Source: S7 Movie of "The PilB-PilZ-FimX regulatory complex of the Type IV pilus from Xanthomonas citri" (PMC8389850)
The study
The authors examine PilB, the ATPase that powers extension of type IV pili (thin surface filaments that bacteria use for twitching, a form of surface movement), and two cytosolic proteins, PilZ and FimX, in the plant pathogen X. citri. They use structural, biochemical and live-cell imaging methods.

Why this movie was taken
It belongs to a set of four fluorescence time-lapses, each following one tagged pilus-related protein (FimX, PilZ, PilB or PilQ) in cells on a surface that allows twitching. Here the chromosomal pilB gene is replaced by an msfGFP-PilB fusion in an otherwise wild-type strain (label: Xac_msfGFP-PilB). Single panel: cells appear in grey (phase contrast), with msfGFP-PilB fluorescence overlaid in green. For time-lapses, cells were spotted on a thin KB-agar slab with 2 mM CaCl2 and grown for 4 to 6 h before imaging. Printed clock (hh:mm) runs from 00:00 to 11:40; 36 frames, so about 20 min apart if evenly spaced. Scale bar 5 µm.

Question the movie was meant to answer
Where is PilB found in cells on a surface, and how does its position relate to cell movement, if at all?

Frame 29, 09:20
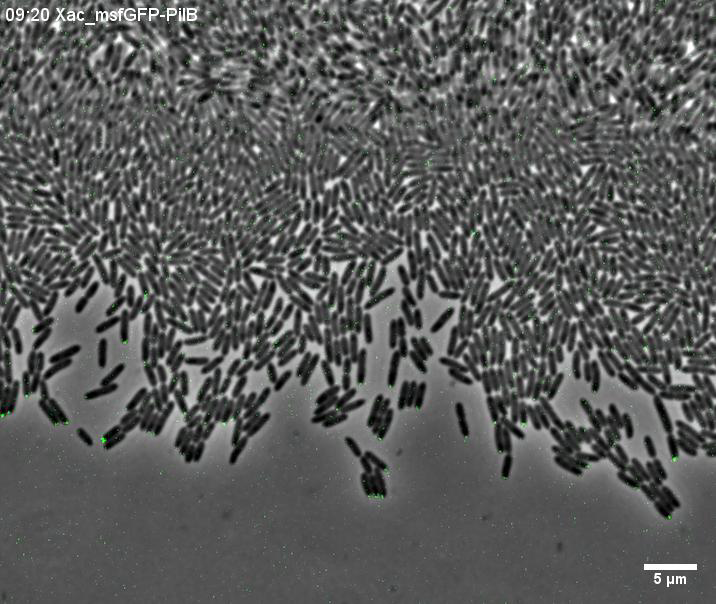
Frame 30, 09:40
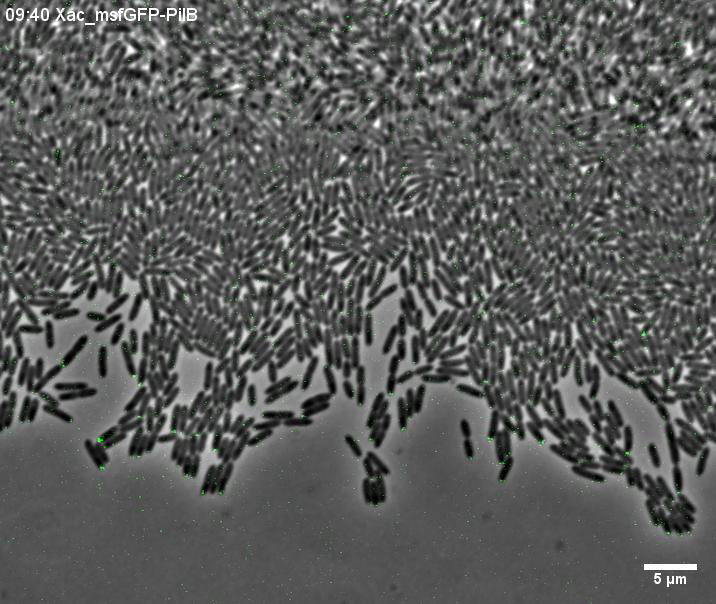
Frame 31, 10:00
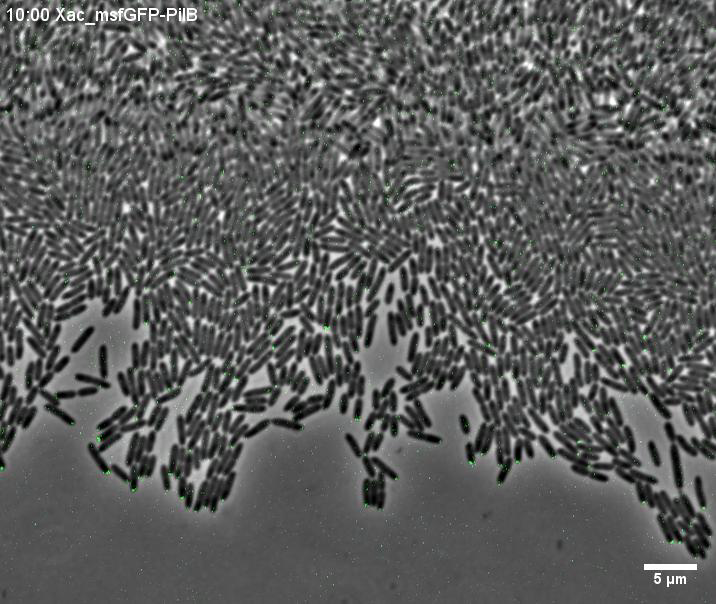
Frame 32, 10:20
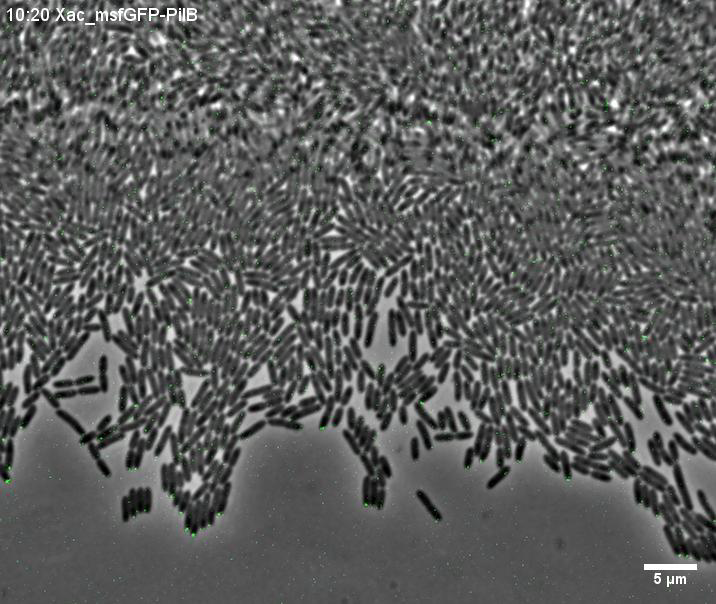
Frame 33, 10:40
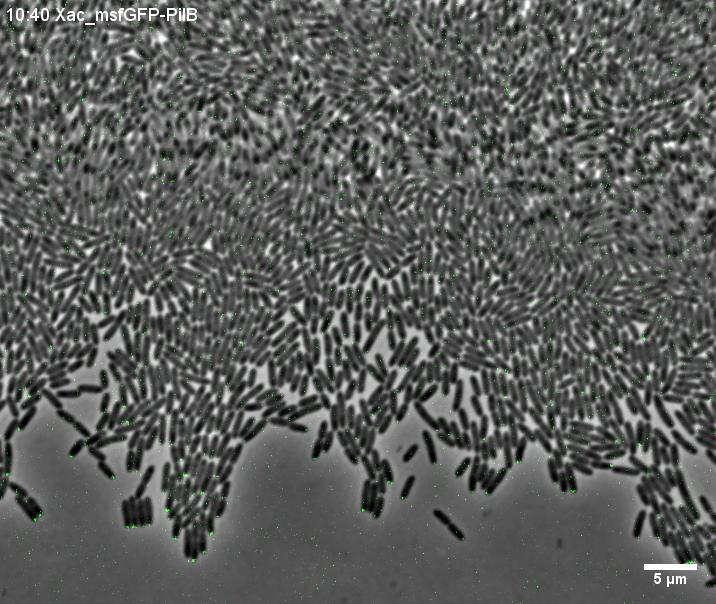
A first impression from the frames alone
The lawn interior seems frozen in place while the front still advances. Frames: from about 09:40 to 10:20, small gaps and an interior focus keep nearly the same positions, while some tips advance about 3 µm per 20 minutes. If growth pressure were pushing the whole sheet outward, interior landmarks should drift toward the front. Inference: late advance may come mainly from an edge zone where twitching cells pull out and rearrange, decoupled from a jammed interior. The notes credit growth with much of the early push but do not test when that push stops.

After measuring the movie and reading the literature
Lawn interior stays still while edge advances
In three filmed bacterial lawns, cells more than about 20 µm behind the edge hardly shift while the edge creeps outward, but a lawn spreading by growth alone is expected to do the same, so this does not show that pili pull the edge forward.

The claim that twitching, not growth, drives the late advance cannot be tested here: there is no lawn without pili, no growth rate from inside the rim, and image matching did not recover the moving rim itself.

What the first reader saw is real. After subtracting agar drift, cells 20–50 µm behind the front moved outward 0.05–0.14 µm per 20 min in 5 of 5 steps (frames 29–33), while the front advanced 0.90–2.41 µm. Of 40 windows followed for 100 min at 25 µm behind the front, 27 survived, with a median of 0.2 µm against 7.2 µm for the front. Imposed shifts were recovered, a mirror-image null gave almost no false static matches, and kymographs agree. At 15–20 µm the matches are fewer and the speeds higher, so 20 µm is the safer limit.

The contrast is not an event of frames 29–33; it is present from about frame 24, and earlier matching is too poor to say when it began. The interior is not inert either, since its texture changes within an hour. It repeats in the FimX movie (8 of 8 sampled steps with measured drift) and the PilZ movie (6 of 6). The PilQ movie shows only small clusters, and the bright-field PilB movie was too coarse to count.

The interpretation is half supported. Advance does come from an edge zone, but growth pressure need not make an interior drift. In modelled non-motile E. coli colonies, radial speed is near zero inside and rises only in the outer ~20 µm, where inner cells buckle upward (PMC6411370). Here a coarse-textured band follows the front and lateral expansion of the interior is only -1.1 to +2.2% per 20 min; whether that means a second layer or stopped growth is untested.

Some numbers lean the other way. At the growth rate of the PilQ clusters, the late area gain needs about 26 µm of growing rim, and the earlier gain about 42 µm, more than the lawn depth then. Matched windows even 5–10 µm from the front are slow. Either pili contribute, or that growth rate is too low and matching misses the movers; at an assumed 10% per 20 min about 12 µm would do.

The paper describes a dense interior, wild-type cells that leave it, and smooth borders in pilus mutants, but the parts viewed, including Fig 6B and S11, plot no speeds. Settled interiors are already noted for P. aeruginosa (PMC4355966). This is an ordinary case of a known behaviour. Filming a pilB-deletion lawn would decide the cause.

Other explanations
(1) Pili-pulled edge detaching from a jammed interior, 0.35. For: loose cells and rafts, gaps opening and refilling; smooth borders in ΔpilZ and PilZ mutants. Also for: the area gain in frames 29–33, 1.16 µm/20 min, needs about 26 µm of growing rim at the S8 rate, and frames 22–25 need about 42 µm, more than the mean lawn depth then of 30–36 µm; matched windows at 5–20 µm are slow and divergence at 8–20 µm is noisy around zero (-1.9 to +2.0%). Against: the S8 rate is probably too low for this movie (if 10% per 20 min is assumed, about 12 µm suffices), matching favours unmoved patches, and cells can enter from outside the field. (2) Ordinary growth-fed edge, pili only roughening it, 0.45. For: non-motile colony models give the same still interior. Against: the balance figures above. (3) Interior growth arrest by nutrient or oxygen shortage: contributes to either, unmeasured, 0.4. (4) Fixed pattern, registration or repeated frames, 0.03: frames differ, specks move, cells are visible. Raw interior displacement near 0 px hints that frames may be registered to the cells, which speck subtraction covers. (5) Matching bias deep inside, 0.03: 83–92% of windows matched at 30–50 µm.

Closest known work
Nearest: PMC6411370 (opened): in simulated non-motile E. coli colonies on hard agar, bottom-layer radial speed is nearly zero inside and rises almost linearly in the outer ~20 µm; interior cells buckle upward. Same: still interior, moving edge, similar length scale. Differs: species, no pili, profile from simulation. PMC12106844 (opened): E. coli, expansion set by a peripheral monolayer, ~60 µm in the model, with verticalized interior. PMC4355966 (opened): P. aeruginosa interstitial twitching; cites Semmler et al. 1999 that cells in mature regions appear to settle; no speed-distance profile in the passages read. PMC11868832 (opened): wild-type P. aeruginosa edges rough, pil-mutant edges smooth; no interior flow in the passages read. Left as new: only the measured speed contrast in three X. citri lawns.

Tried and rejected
Phase-correlation drift failed when the front entered the strip; replaced by specks. Front estimates clipped at the image bottom were redone (94% of columns usable at step 34, 76% at step 35). Direct matching at lags of 60 min or more fails (accepted matches fall to 20%, null 15–17%). Before about frame 23 deep matching is near the null rate, so when stillness begins is unknown. The growth-balance test is inconclusive. Divergence in the 8–20 µm band is too noisy. S5 steps 37–39 and S6 steps from 33 on lack specks and are not counted. The S3 measurement is coarse (0.23 µm per pixel) and not counted.

